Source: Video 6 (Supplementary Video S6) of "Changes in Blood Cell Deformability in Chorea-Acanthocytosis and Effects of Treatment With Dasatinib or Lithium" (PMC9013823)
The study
The authors measure how readily blood cells from five patients with chorea-acanthocytosis (loss-of-function mutations in VPS13A) deform in microfluidic channels, compared with healthy donors, before, during and after dasatinib or lithium treatment.

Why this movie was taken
It is one of eight example recordings for the low-shear shape analysis, in which red blood cells are sorted by eye by membrane morphology (normal-looking normocytes, or acanthocytes with thorn-like protrusions) and by their shape in flow. This one shows an acanthocyte. The patient and treatment stage are not stated. The images are greyscale, with no fluorescent marker. The channel is 10 × 10 µm in cross-section and is filmed near its end over about 435 µm. The top strip shows the channel (scale bar 20 µm); the lower inset is an enlarged view of a cell between the channel walls (scale bar 10 µm). The printed clock runs from 0 to 230 ms over 174 frames.

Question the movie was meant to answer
What shape does an acanthocyte have while it travels along the channel, and does the flow change it?

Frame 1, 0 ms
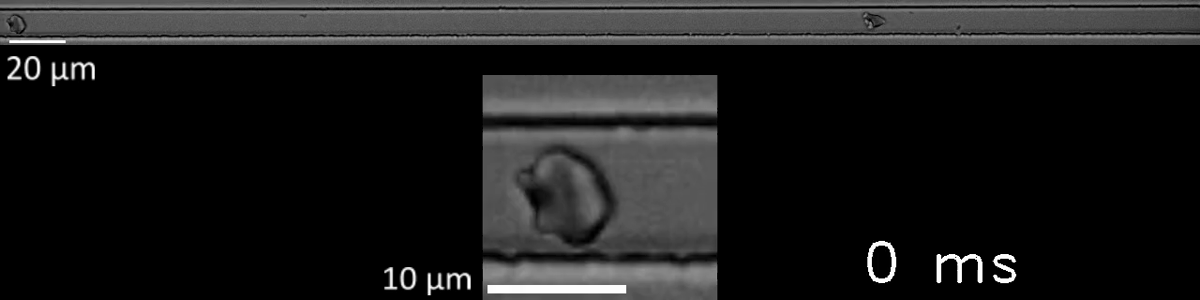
A red cell is essentially a bag of haemoglobin inside a lipid bilayer tethered to an elastic spectrin-actin network. With excess membrane area and no nucleus, a healthy cell can fold into parachute or slipper shapes in a capillary-sized channel, where flow is fastest at the centre and drags back along the walls. In chorea-acanthocytosis, VPS13A, a protein that other work links to bulk lipid transfer at membrane contacts, is lost. How that produces thorns is not settled, but altered bilayer lipids and disturbed membrane-cytoskeleton anchoring, with raised Lyn kinase activity, are the leading ideas. The movie asks whether the gentle shear of a 10 µm channel can reshape such a cell, or whether it keeps its own form.

At 0 ms the enlarged cell, apparently the one at the near end of the channel, is about 7 µm across and does not fill the lumen; it lies closer to one wall. Its membrane is smooth and convex on one side, but notched on the other, with a small knob beside a dark indentation. That asymmetry fits an acanthocyte, though the hollow could also be partly a flow-induced fold. A second, angular cell lies far ahead, so crowding is unlikely to shape this one. A single frame cannot separate intrinsic shape from deformation.

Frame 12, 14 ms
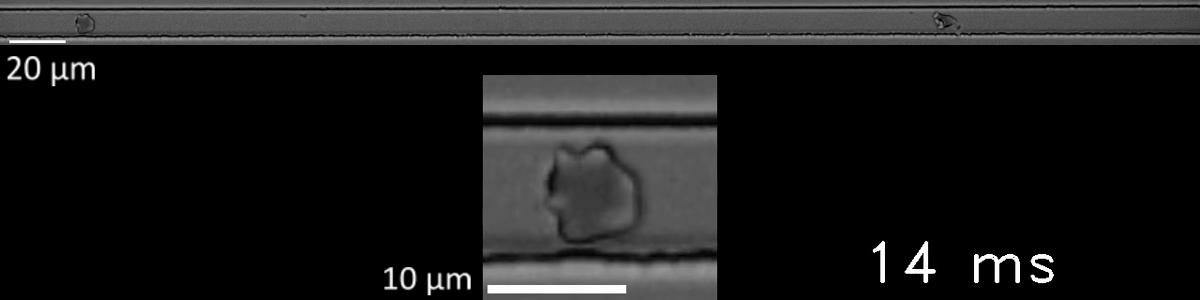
The acanthocyte is carried along while slowly turning, and the new view shows its thorns more clearly. It travels about 24 µm in 14 ms (roughly 1.7 mm/s), and the distant cell advances by nearly the same amount, so both ride the same flow without closing on each other. The dark rear hollow shrinks gradually, to less than half its area by about 12 ms and to a thin edge by 14 ms. Blunt bumps become distinct along the rear and upper margin, ending as an angular, scalloped outline still about 7 µm across.

The cell remains nearer one wall, where fluid on its two sides moves at different speeds. Its rear knob swings round by roughly 20° in the sense that carries the axis-facing side forward, as that imbalance predicts. The fading hollow suggests that it also rolls partly out of the image plane, bringing new protrusions to the rim. Some unfolding of the hollow could contribute, because one projection cannot separate the two. The cell does not stretch or settle into a parachute; keeping its size and knobbly margin favours turning over large deformation, though the interval is short.

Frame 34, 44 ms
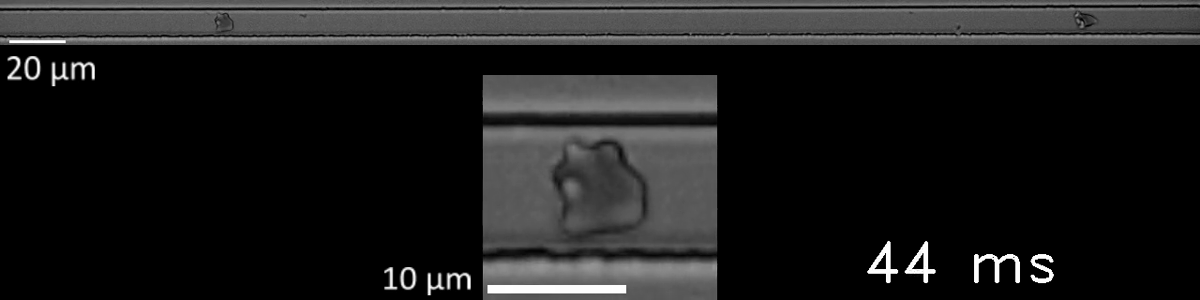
The acanthocyte holds its knobbly shape while the flow turns it slowly and lets it drift toward the channel axis. The same two blunt thorns stay recognisable on its upper margin for the full 30 ms, while a bright spot at the rear edge becomes distinct just inside the outline and the front shoulder sharpens above a shallow dent. Such gradual, coordinated changes fit a small roll that carries one protrusion onto the visible face, although slight local bending is possible.

The cell covers about 49 µm, still near 1.7 mm/s. Its centre shifts by only about a quarter of a micrometre, mostly after 36 ms, so it is still slightly off-centre. It turns less than in the first 14 ms even before that shift, so centring alone does not explain the slowing; a lopsided body also feels a torque that changes with its orientation. The distant cell keeps pace on the axis and holds a pointed, smooth front with a knobbly rear without visible turning, so a different steady attitude is possible in this flow. The acanthocyte neither elongates nor folds into a parachute, so its thorns look like features of the membrane and its skeleton rather than products of the flow.

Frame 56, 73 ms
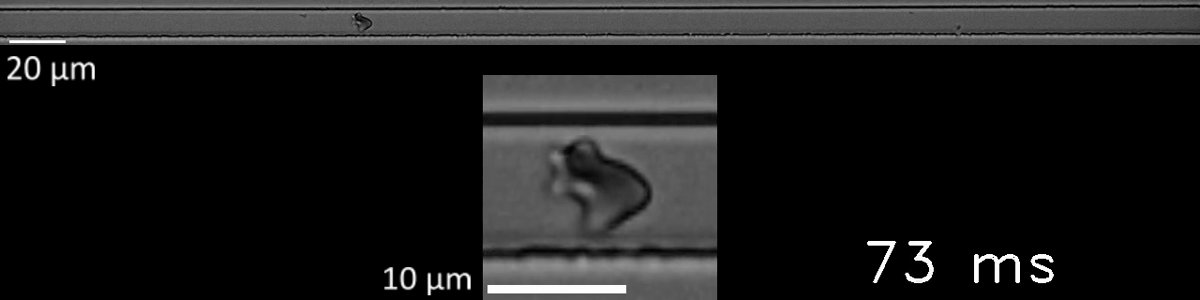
The acanthocyte now shows a very different profile: a pointed, smooth leading nose and a deeply notched, knobbly rear. The front shoulder sharpens gradually from about 53 ms, the lower margin swings up toward the nose, and the lighter upper thorn moves rearward. In the last 5-10 ms the rear notch deepens and a dark patch appears beside the upper thorn. The cell still spans about 7 µm, but its projected area falls by roughly 15-20%, mainly at the lower rear.

Continued rolling probably explains much of this, since thorns persist at the upper rear while one flank appears to turn out of view. The projected turn is now opposite to that of the first 14 ms, although the cell has not clearly crossed the axis, so shear across the visible plane alone is a poor explanation; roll out of the plane, which depends on a depth this view cannot show, is more likely. A convex front and hollow rear also resemble a partial parachute-like fold, which faster flow at the axis would promote. The distant cell, which has now left the field, had a similar profile but held it steadily, whereas this one is still changing. The acanthocyte lies within about 0.1-0.2 µm of the axis at about 1.7 mm/s; its thorns persist, but the body between them may bend.

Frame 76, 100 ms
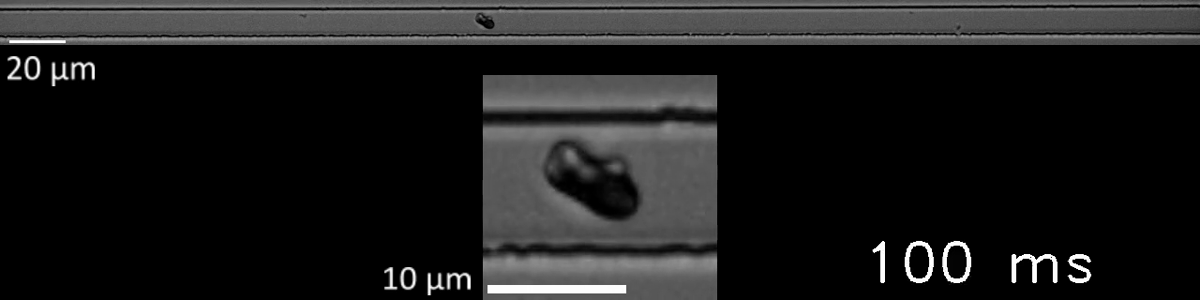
The acanthocyte keeps rolling and now presents its narrow side, so the broad, notched body of 73 ms becomes a compact, oblique peanut. From about 77 to 92 ms the lower flank and rear hollow withdraw from the outline, leaving a waisted profile roughly 4 µm wide but still 7-8 µm long. By 96-100 ms it thickens again, and bright knobs emerge on its upper, forward-facing side.

Narrowing across one axis with little lengthening, then new bumps appearing, is what a thorny disc would show as it passes through an edge-on view. The darker body fits a longer optical path through haemoglobin-rich cytoplasm. This makes a parachute-like fold at 73 ms less likely, although some bending at the waist cannot be excluded.

The cell drifts across the midline between the two visible walls and ends slightly on the other side, by a few tenths of a micrometre at most, still at about 1.6-1.7 mm/s. It rolls fastest while centred in this view, so the visible shear is not what turns it. Its lopsided shape probably keeps drag uneven, or it may lie off-centre in depth, which this view cannot show; a stiff membrane skeleton may also resist settling into a symmetric form.

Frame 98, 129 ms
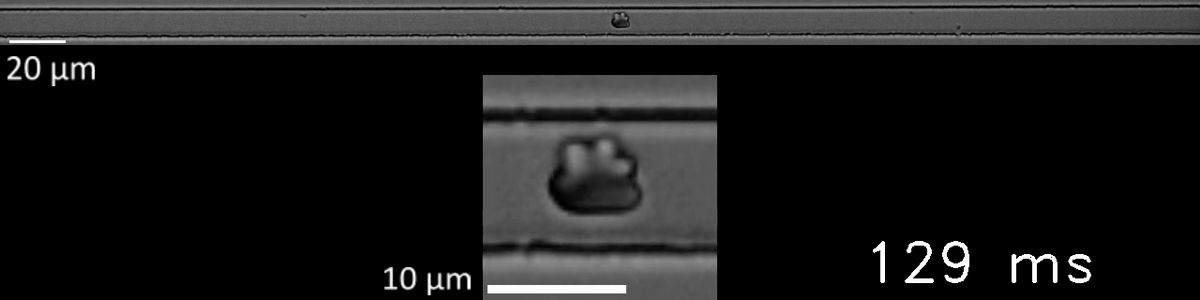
The acanthocyte rolls out of its narrow view and shows a broad, knobbly face again, then almost stops changing. Most of the turn happens between 100 and about 114 ms: the dark, waisted body opens into a scalloped profile roughly 7 µm long and 6 µm across, and the bright knobs spread into a row of three blunt protrusions along the upper, forward-facing margin. The base stays smooth and convex. From 114 to 129 ms those knobs keep nearly the same spacing while the base settles roughly parallel to the wall.

The return of a broad, thorny face supports the edge-on reading at 100 ms, although some unfolding at the waist could add to it. Rotation is uneven, as expected for a lopsided body whose torque depends on orientation. Travel stays near 1.7 mm/s, close to the axis, so the slowing is not due to slower transport. The lasting knobs suggest a shape held by the membrane and its skeleton, with this gentle flow mainly reorienting it.

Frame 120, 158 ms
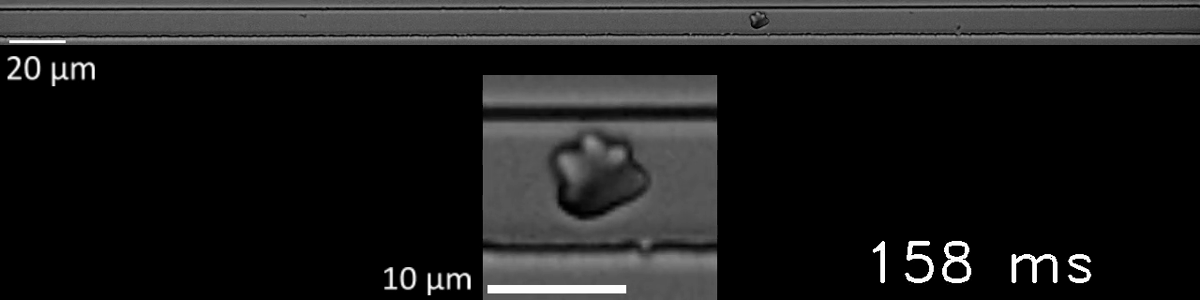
The acanthocyte now turns mostly within the image plane, almost as a rigid body. Between 129 and 158 ms its smooth base swings from nearly parallel to the wall to roughly 25-30° off it, lifting the front corner as the three knobs shift rearward together. They keep their order and nearly the same spacing, and the cell still spans about 7 µm. The turn is gradual, slow at first and clearest after about 144 ms.

This is stronger evidence than the earlier out-of-plane views, because the same landmarks can be followed throughout. The cell's centre sits about half a micrometre from the axis, and its axis-facing side swings forward, as expected where fluid nearer the axis moves faster. The front corner becomes more pointed, so slight bending or residual roll remains possible. At about 1.7 mm/s, flow reorients the cell without visibly smoothing its thorns or folding it into a parachute; a stiff or altered membrane skeleton probably helps hold that shape, although stiffness is not measured here.

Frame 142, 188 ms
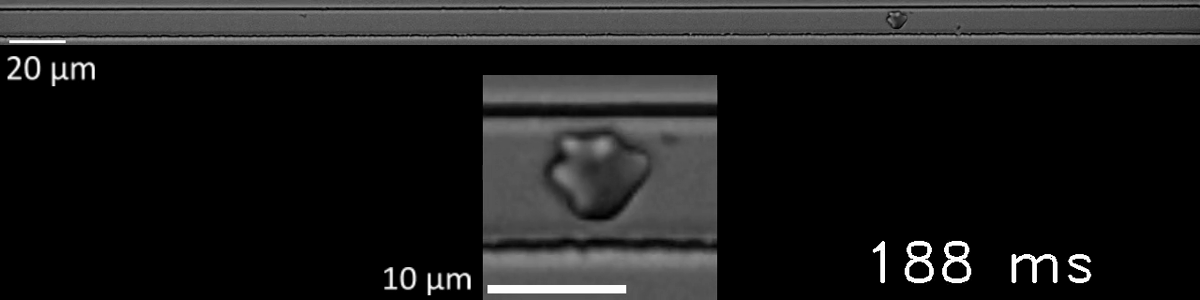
The acanthocyte keeps turning in the same direction, carrying its thorns with it like fixed features on a nearly rigid body. Most of the turn, roughly 20-25°, comes before about 178 ms: the front corner rises, the smooth base swings up to about 45° to the flow, and the three knobs move rearward in unchanged order until one forms the rear shoulder and two lie level along the wall-facing side. From 178 to 188 ms it turns only about another 5°.

The visible face also broadens: it lengthens from about 7 to nearly 8 µm along the flow and its area grows by roughly 5-15%. The turn is therefore not purely in the image plane; residual roll toward a flatter view is the simplest reading, and mild bending or spreading is another, which would also account for the wider-set knobs and wedge-like lower end. Travel stays at about 1.7 mm/s, a little further off the axis, so the small shear difference across the cell probably still drives the turn, with the torque weakening at certain orientations of its lopsided body. The wedge points toward a side wall rather than downstream, so it is not a parachute. The persistent thorn pattern again favours reorientation over reshaping.

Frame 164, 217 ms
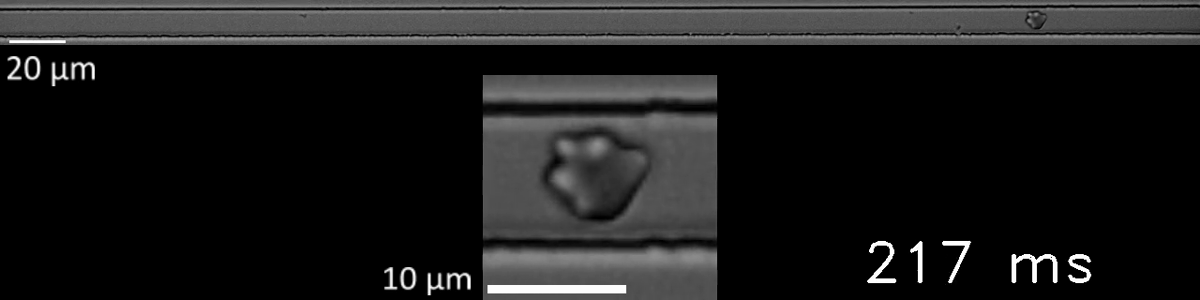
The acanthocyte has nearly stopped turning and travels as an almost fixed, thorny shape. From 188 to 217 ms the rear-shoulder knob and the two knobs facing the wall keep their order and roughly their spacing. The front corner rises only slightly and the smooth base steepens by about 5°, far less than in the two previous intervals.

The cell still covers about 50 µm at about 1.7 mm/s, so it is transported as before. Its centre remains a few tenths of a micrometre off the axis, only about 0.1 µm nearer than at 188 ms and not clearly nearer than at 158 ms, when it was turning quickly. Re-centring is therefore a weak explanation for the pause. More likely, the lopsided body has reached an orientation in which the torque on it is small, and this may be a pause rather than a stable end state.

With rotation almost removed as a confounder, the cell does not relax, stretch or fold into a symmetric parachute over 29 ms. That supports thorns maintained by the membrane and its skeleton, though constant flow cannot by itself reveal how stiff they are.

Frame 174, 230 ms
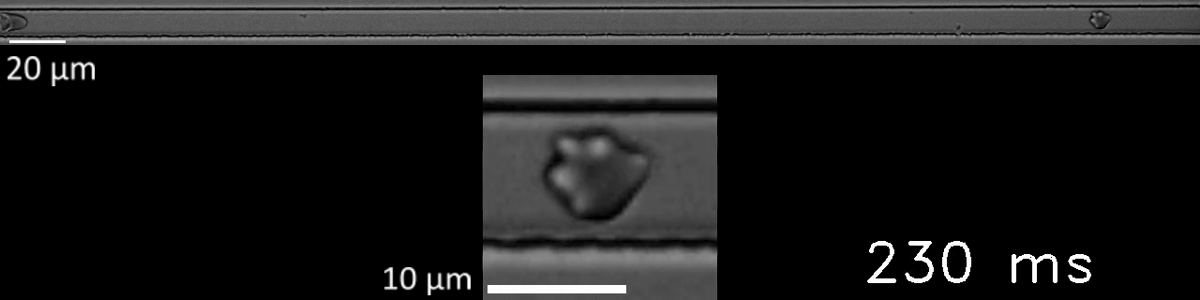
The acanthocyte leaves its shape and orientation essentially unchanged over these last 13 ms: the rear-shoulder knob, the two wall-facing knobs and the steep smooth base all hold their places while it travels another 22 µm or so, still near 1.7 mm/s. The pause in turning has therefore lasted about 40 ms, though that does not prove a stable orientation.

From about 225 ms another cell enters upstream. By 230 ms it shows a smooth, rounded nose about 6.5 µm across and a deep rear hollow edged by a curved rim, with nearly 10 µm of its length already in view; this is the profile of a parachute or bullet. It moves at about the same speed, so this flow probably can fold another cell that the acanthocyte does not resemble. That would point to a difference between the cells themselves, in membrane, skeleton or resting shape. The newcomer is not yet fully in view and is followed for only about 5 ms, so the comparison is suggestive only.

Across the movie, the flow mainly rolls this cell and leaves its thorns intact; mild bending, especially around 73 ms, remains unresolved.

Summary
A red cell's shape reflects its lipid bilayer, the spectrin-actin network beneath it and the forces of flow. In this 10 µm channel, faster axial flow can fold a compliant cell, while unequal shear on its two sides rolls it. This acanthocyte travels at about 1.7 mm/s throughout and mostly rolls. At 0 ms it lies nearer one wall with a hollow rear; by 14-44 ms its thorns are clear and it drifts slowly toward the axis, crossing the midline at about 80-95 ms and ending a few tenths of a micrometre beyond it. At 73 ms a pointed front and notched rear suggest an oblique view or a partial fold. It narrows to about 4 µm near 92 ms, probably edge-on, then shows a broad face with three knobs by 129 ms. From 129 to about 178 ms it turns by nearly 50° mainly in the image plane, carrying those knobs in fixed order while its face broadens a little, and then almost stops turning until 230 ms. Other work reports altered band 3 linkage to the skeleton and raised spectrin density in these patients' red cells (PMC11983514). Such changes probably help maintain the thorns, but the movie shows no molecules.

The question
The acanthocyte has an irregular body 7-8 µm across with blunt thorns, and flow mainly changes its orientation. The authors list this recording as an undeformed acanthocyte, which fits. The best evidence is 129-188 ms, when the three knobs and smooth base turn together, and 188-230 ms, when the shape persists with little rotation. I see no sustained symmetric parachute or progressive stretching. The smooth narrowing from 44 to 92 ms and the broadening after it favour rolling, but bending at 0 and 73 ms cannot be excluded from one projection. Filming near the channel's end also misses any earlier deformation on entry. One cell, with no change in flow, cannot establish stiffness or represent the patient's cells: a companion recording listed as a deformed acanthocyte shows a cell holding a domed front and knobbly, hollow rear in slower flow, about 0.3 mm/s.

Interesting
First, from 129 ms the thorns cluster on one side, opposite a smooth base. Uneven spacing of protrusions is typical of acanthocytes (PMC11983514), and could mean that membrane-skeleton defects are regional. Confidence is moderate for the visible asymmetry and low for its cause, since hidden thorns are possible. Three-dimensional imaging of spectrin, actin and band 3 in acanthocytes would test it.

Second, turning is uneven and nearly stops after about 178-188 ms, although speed stays constant. The lopsided cell has more likely reached a low-torque orientation than been centred, because its distance from the axis hardly changes; its depth in the channel is unknown. Confidence is high for the pause and low for its stability. Longer tracking and simulations using measured shapes would separate these.

Third, the neighbours behave differently. The cell ahead keeps a pointed front and knobbly rear almost unchanged until it leaves near 65 ms, and the cell entering at about 225 ms looks smooth and parachute-like. Cells may therefore differ in compliance, resting shape or orientation under the same flow. Confidence is moderate for the steady profile ahead and low for the newcomer, which is only partly seen. Following many cells through the whole channel, then measuring each one's relaxation after flow stops, would test this.

